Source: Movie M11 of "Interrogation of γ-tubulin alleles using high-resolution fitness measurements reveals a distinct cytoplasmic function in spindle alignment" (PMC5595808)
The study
The authors compare budding yeast carrying phosphomimetic point mutations in γ-tubulin (gene TUB4), using genetic interaction screens and live imaging of the mitotic spindle.

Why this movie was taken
It is one of six movies (M10 to M15) of representative wild-type and γtub-Y362E cells with metaphase spindles (two spindle poles 0.8 to 2 µm apart). The caption does not give the genotype; from the order, M11 is probably wild-type, but this is unsure. Microtubules are labelled with Venus-Tub1 (α-tubulin, green) and spindle pole bodies with Spc42-Cerulean (red in the paper's figure; overlap with green may look yellow). Single panel, spinning-disk confocal, 25 °C; probably a maximum projection of a Z-stack. 61 frames, 5 s apart, for 5 min; the pole channel was collected only every 10 s. No scale bar or printed clock.

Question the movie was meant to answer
How many astral (cytoplasmic) microtubules are there at each spindle pole over time, and how do they and the spindle behave?

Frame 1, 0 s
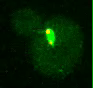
This is a budding yeast cell in a closed mitosis, with its spindle assembled inside an intact nucleus between two spindle pole bodies embedded in the nuclear envelope. At each pole, γ-tubulin complexes nucleate microtubules on both faces: nuclear ones that hold kinetochores and overlap between the poles, and a few astral ones that enter the cytoplasm. From other work, astral microtubules are guided to the bud by Kar9 and myosin V on actin cables, then pulled at the cortex by dynein, so the spindle lines up across the neck before anaphase. The experiment asks how many astral microtubules each pole keeps, and how they behave, when γ-tubulin is altered; this cell is probably wild-type.

The spindle is in metaphase: Venus-Tub1 fills a short, dense bar between two Spc42 foci. It sits in the mother near the neck, still oblique to the mother–bud axis. The bud-facing pole sends a faint astral microtubule toward the neck, so it probably already has a link to the bud. The far pole has only a short tubulin stub, perhaps a second astral microtubule. Spc42 is brighter at the bud-facing pole, which might mark the older pole body, though a focus difference could also explain it.

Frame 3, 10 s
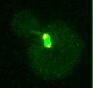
The bud-facing pole keeps its astral microtubule. By 10 s this runs as a clearer, continuous line from the pole through the neck to the edge of the bud, which strengthens the idea of a link to the bud. Its length is about the same as at 0 s, so it has probably come into better view rather than grown. Most of the spindle's shift is shared by mother and bud, so it cannot be read as a pull by dynein or myosin V.

The far pole loses its tubulin stub, which is fainter at 5 s and gone at 10 s. A short astral microtubule shrinking back after catastrophe could do this within seconds. However, Spc42 now sits at the corner where the stub emerged, so the stub may have been spindle tubulin offset from the pole signal, and its identity is less secure. The pole-to-pole distance is nearly unchanged, as expected for metaphase, when cohesin holds sister chromatids against outward spindle forces.

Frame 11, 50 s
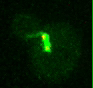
The bud-facing pole's long astral microtubule changes course while its spindle stays in metaphase. At 15–25 s it reaches into the bud; from 35 s it points to the bud's side near the neck and holds that direction through 50 s. The switch, roughly 30–40° within 5 s, is too fast for disassembly and regrowth at usual yeast rates, so the microtubule probably pivoted at the pole. In other work, pivoting at the daughter-bound pole is driven largely by the Kar9 pathway (PMC3983083). An existing second microtubule coming into view is also possible. The earlier bud link now looks movable rather than fixed.

That pole also shows a short projection at 35–45 s, perhaps a second astral microtubule; by 50 s it merges with the long one's curved base, so the count is one or two. Faint projections beside the spindle (25–30 s) and at the far pole (45 s) do not last, suggesting brief, unstable microtubules.

The spindle tilts toward the neck at 20–25 s and then partly turns back, but its centre keeps the ground it gained: by 45 s it lies about a third of a spindle length closer to the neck than at the start. This fits traction from the bud through the long microtubule, although no motor is labelled. At 50 s the spindle looks longer and steeper and jumps back from the neck in one frame, so that frame is weak evidence for movement; the poles are only modestly farther apart, which could be stretching or reduced tilt in depth, not anaphase.

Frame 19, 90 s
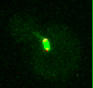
The bud-facing pole now clearly carries two astral microtubules, which settles the earlier count of one or two. They fork from the pole at 55 s and separate by 65 s, one toward the bud's side and one closer to the neck. At 70 s they run as a single thicker, brighter process, then diverge again at 75 s, so both probably pivot at the pole and briefly lie side by side. A second microtubule also makes the 35 s switch in direction less certain as a sweep by one filament.

The side-directed microtubule is thin at 75 s and no longer separate at 80 s, when one thick process points to the neck. That process is still nearly twice as bright at 80 s as at 85–90 s, so the two filaments probably lie together once more and one is then lost, perhaps by catastrophe. Any astral microtubule at the far pole remains short and intermittent.

The spindle's pole-to-pole distance falls by about a quarter from 60 to 90 s, mostly as the bud-facing pole backs away from the neck, and the spindle's centre retreats too. Losing cortical traction could cause this, but tilting in depth could explain the shortening. It remains in metaphase.

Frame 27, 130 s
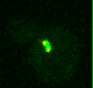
The bud-facing pole loses its last long astral microtubule. It is shorter and fainter at 95 s and essentially gone by 100–105 s, so it probably shrank back to the pole after catastrophe. About one spindle length disappears in 10–15 s, however, which is several times faster than the mean shrinkage reported for pre-anaphase bud-directed astral microtubules in one study (0.57 µm/min, PMC2958848), so swinging out of the sharpest focus probably added to the loss. That pole then shows no clear astral microtubule through 115 s. A faint stub facing the neck at 125–130 s may be renewed growth from γ-tubulin complexes on its outer face, but it is barely above background.

The far pole shows small lateral projections at 95, 105 and 115 s, but not at 110 s. These may be short-lived astral microtubules, though they are near the limit of detection.

With no visible link to the bud, the spindle now sits at its farthest from the neck so far and its tilt fluctuates. At 100 s it looks longer and steeper for one frame, much as at 50 s, so this is probably not real stretching. At 110 s tubulin reaches past the bud-facing Spc42 focus while the other focus lies beyond the spindle's far end, as if the spindle moved between the two channel exposures; anaphase has not begun.

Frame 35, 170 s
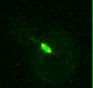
The bud-facing pole rebuilds its astral microtubule and regains a probable link to the bud. The stub suspected at 130 s now looks like real regrowth: it becomes a clear process by 145 s, and by 165–170 s it reaches through the neck region to the bud, about one and a half spindle lengths long. That gradual gain fits tip polymerisation better than an existing filament swinging into view. Kar9 and myosin V probably steer the tip, though neither is labelled.

The spindle turns from steeply oblique to nearly parallel with the mother–bud axis, mostly between 135 and 145 s, and keeps the new alignment from 155 s. At 150 s it looks steeper and longer, but only for that frame and in the same way as at 50 and 100 s, so this is probably a recurring imaging shift rather than a flip. Sustained alignment alongside regrowth suggests guidance or traction from the bud, but the spindle makes no clear advance to the neck.

The far pole shows a tubulin projection only in that same 150 s frame, so it is weak evidence for an astral microtubule. A faint second projection beside the bud-facing pole (145–155 s) also disappears. Pole separation still fits metaphase.

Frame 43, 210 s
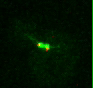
The bud-facing pole keeps one long astral microtubule throughout, so the link rebuilt by 170 s is stable in presence but not in position. The microtubule leans toward the bud's side near the neck at 180–185 s, then reaches deeper into the bud, growing in projection from about one spindle length at 180 s to nearly two by 195–200 s, and curves near its base at 205 s. It probably pivots at the pole while its tip explores the bud, with Kar9–myosin V or dynein as candidate drivers; in other work the Kar9 pathway drives most of this pivoting (PMC3983083).

The far pole shows its clearest astral microtubule yet at 210 s: a thin process about one spindle length long, pointing away from the bud. It is at most a trace at 205 s, and polymerisation is too slow to add that length in 5 s, so it probably swung or came into view. With one frame, its persistence is unknown.

As the microtubule extends into the bud, the spindle advances: its centre moves about a quarter to a third of a spindle length closer to the neck between 170 and 190 s and stays there through 210 s. Bud-directed traction would do this, though no motor is labelled. The spindle also rotates out of the near-axial alignment seen at 170 s, so that alignment was temporary. Pole separation stays similar, consistent with continued metaphase.

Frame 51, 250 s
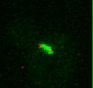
The bud-facing pole loses its long astral microtubule a second time. Still reaching toward the bud at 215 s, it is shorter at 220 s, a short stub pointing sideways at 225 s, a trace at 230 s and absent by 235 s. Progressive shortening over about 15 s suggests catastrophe and depolymerisation back to the pole, as near 100 s; tilting out of view probably contributes, because the loss is again fast. No clear replacement follows; a faint line beside that pole at 250 s is barely above background.

The far pole's process from 210 s is already gone at 215 s, so it was brief. A faint line about one spindle length long runs from that pole into the mother at 245 s and also fails to persist.

As the bud link disappears, the spindle falls back into the mother, losing by 250 s the advance it made before 210 s. Lost traction could explain this, and the same retreat accompanied the first loss. Its angle still fluctuates. At 250 s it looks longer and steeper, but similar one-frame changes came at 50, 100, 150 and 200 s, so this is not evidence of anaphase. Tubulin beyond the far Spc42 focus then is probably not astral: both foci are offset toward the bud, suggesting movement between channel exposures.

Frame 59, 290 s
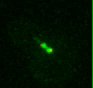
The bud-facing pole is building an astral microtubule again, the second clear regrowth in this movie. It has no definite process at 255–265 s, a faint stub at 270–275 s, then at 285–290 s a line nearly as long as the spindle, aimed at the neck. Polymerisation from γ-tubulin complexes at the pole's outer face is likely, although some of this quick gain may be the filament swinging into view. Contact with the bud is uncertain. The far pole shows no lasting astral microtubule.

The spindle turns at 280 s to line up roughly with the new microtubule, so guidance from the bud may be returning, but its angle has fluctuated without such a link too, and its centre does not move toward the neck.

The poles move apart by about a quarter at 260–270 s, the widest separation so far, then return by 280–290 s. Brief stretching or the spindle turning flat to the focal plane could do this; because it reverses, it is not the start of anaphase. Venus-Tub1 shows two lobes near the poles with a dimmer middle, which fits metaphase, with short kinetochore microtubules clustered at each pole and fewer interpolar microtubules between. This need not be a new arrangement, because the brighter tubulin signal of earlier frames saturated and would have hidden it.

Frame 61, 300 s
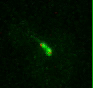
The bud-facing pole keeps its regrown astral microtubule and extends it toward the bud. The filament looks shorter and fainter at 295 s, then reaches slightly more than one spindle length at 300 s. That last gain is too fast for yeast polymerisation alone, so part of the filament was probably out of view at 295 s. A renewed bud link is plausible, but its tip fades before a clear cortical contact.

The spindle appears to pivot by 10–15° in the last frame: the far pole swings while the bud-facing pole stays nearly in place, bringing the spindle toward line with the microtubule. This could mean the bud-facing pole is tethered. However, the tubulin image has turned the same way for one frame every 50 s, at 50, 100, 150, 200 and 250 s, so a recurring imaging shift is as likely. Tubulin beyond the far Spc42 focus, also seen at 100 and 250 s, is for the same reason weak evidence for an astral stub.

Pole separation is nearly unchanged, so the cell ends the movie in metaphase. Its bud-facing pole has carried zero to two astral microtubules, usually one, lost and rebuilt twice; the far pole's were brief.

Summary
Budding yeast aligns its spindle with astral microtubules, which γ-tubulin nucleates on the cytoplasmic face of each spindle pole body. From other work, Kar9–myosin V and dynein connect them to the bud. Throughout this movie the cell stays in metaphase, its spindle in the mother and its pole separation fluctuating without sustained increase; the widest separation, at 260–270 s, reverses. The bud-facing pole does most of the visible work. Its long astral microtubule reaches toward or into the bud from 0 to 50 s and changes direction near 35 s. Two microtubules fork from this pole at 55–65 s, merge at 70 s, diverge at 75 s and probably lie together again at 80 s before one is lost. The last one shortens and is gone by 105 s, probably after catastrophe. Regrowth is clear by 145 s and reaches the bud by 165–170 s. A second loss is complete by 235 s, and a second regrowth follows from 270 s to the end. The far pole makes only short or brief projections. The spindle's centre lies about a third of a spindle length closer to the neck at 20–65 s and 185–215 s, when a long microtubule reaches toward the bud, than around the two losses. Its angle fluctuates, with near-axial alignment at 155–170 s.

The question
The movie answers this partly. The bud-facing pole carries zero to two astral microtubules, usually one: one or two at 35–50 s, two at 55–75 s and probably 80 s, one at 85–95 s, one at 145–225 s and from about 270 s, and none clearly visible at 105–115 s and 235–245 s. The far pole usually shows none, with brief candidates at 95–115, 210 and 245 s. The spindle tilts, moves toward the neck and falls back, but does not elongate into anaphase. The counts are minimum estimates, because Venus-Tub1 fades, short microtubules can hide beside the bright spindle, and side-by-side filaments look like one. A turn and shift of the tubulin image recurring every 50 s makes single-frame changes at those times unreliable. Genotype is not stated and there is one cell, so the movie cannot show what Y362E changes.

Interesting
Persistent astral microtubules belong to the bud-facing pole, which also has the brighter Spc42 in most pole images. It may be the older pole body; in other work Kar9 loads asymmetrically onto the old pole in metaphase (PMC7669271). The asymmetry is fairly sure, its cause is not. Slow-maturing Spc42-RFP would mark pole age, and labelled Kar9 would show its distribution.

Two microtubules at that pole seem to lie together at 70 s and separate by 75 s. Kar9 complexes or Bim1 could pair them briefly, or they may simply overlap in projection. I am moderately sure of two filaments but unsure of pairing. Faster volumetric imaging, with and without Kar9, would test it.

The spindle approaches the neck at 0–45 s and 170–190 s, while a long microtubule reaches the bud, and retreats around each loss. Bud-directed traction could do this. However, the first retreat began near 70 s, before the last microtubule was gone, and the regrowth after 270 s brought no advance by 300 s, so confidence is moderate for the association and low for the cause. Severing the microtubule by laser, or imaging myosin V and dynein mutants, would show whether position depends on that link.

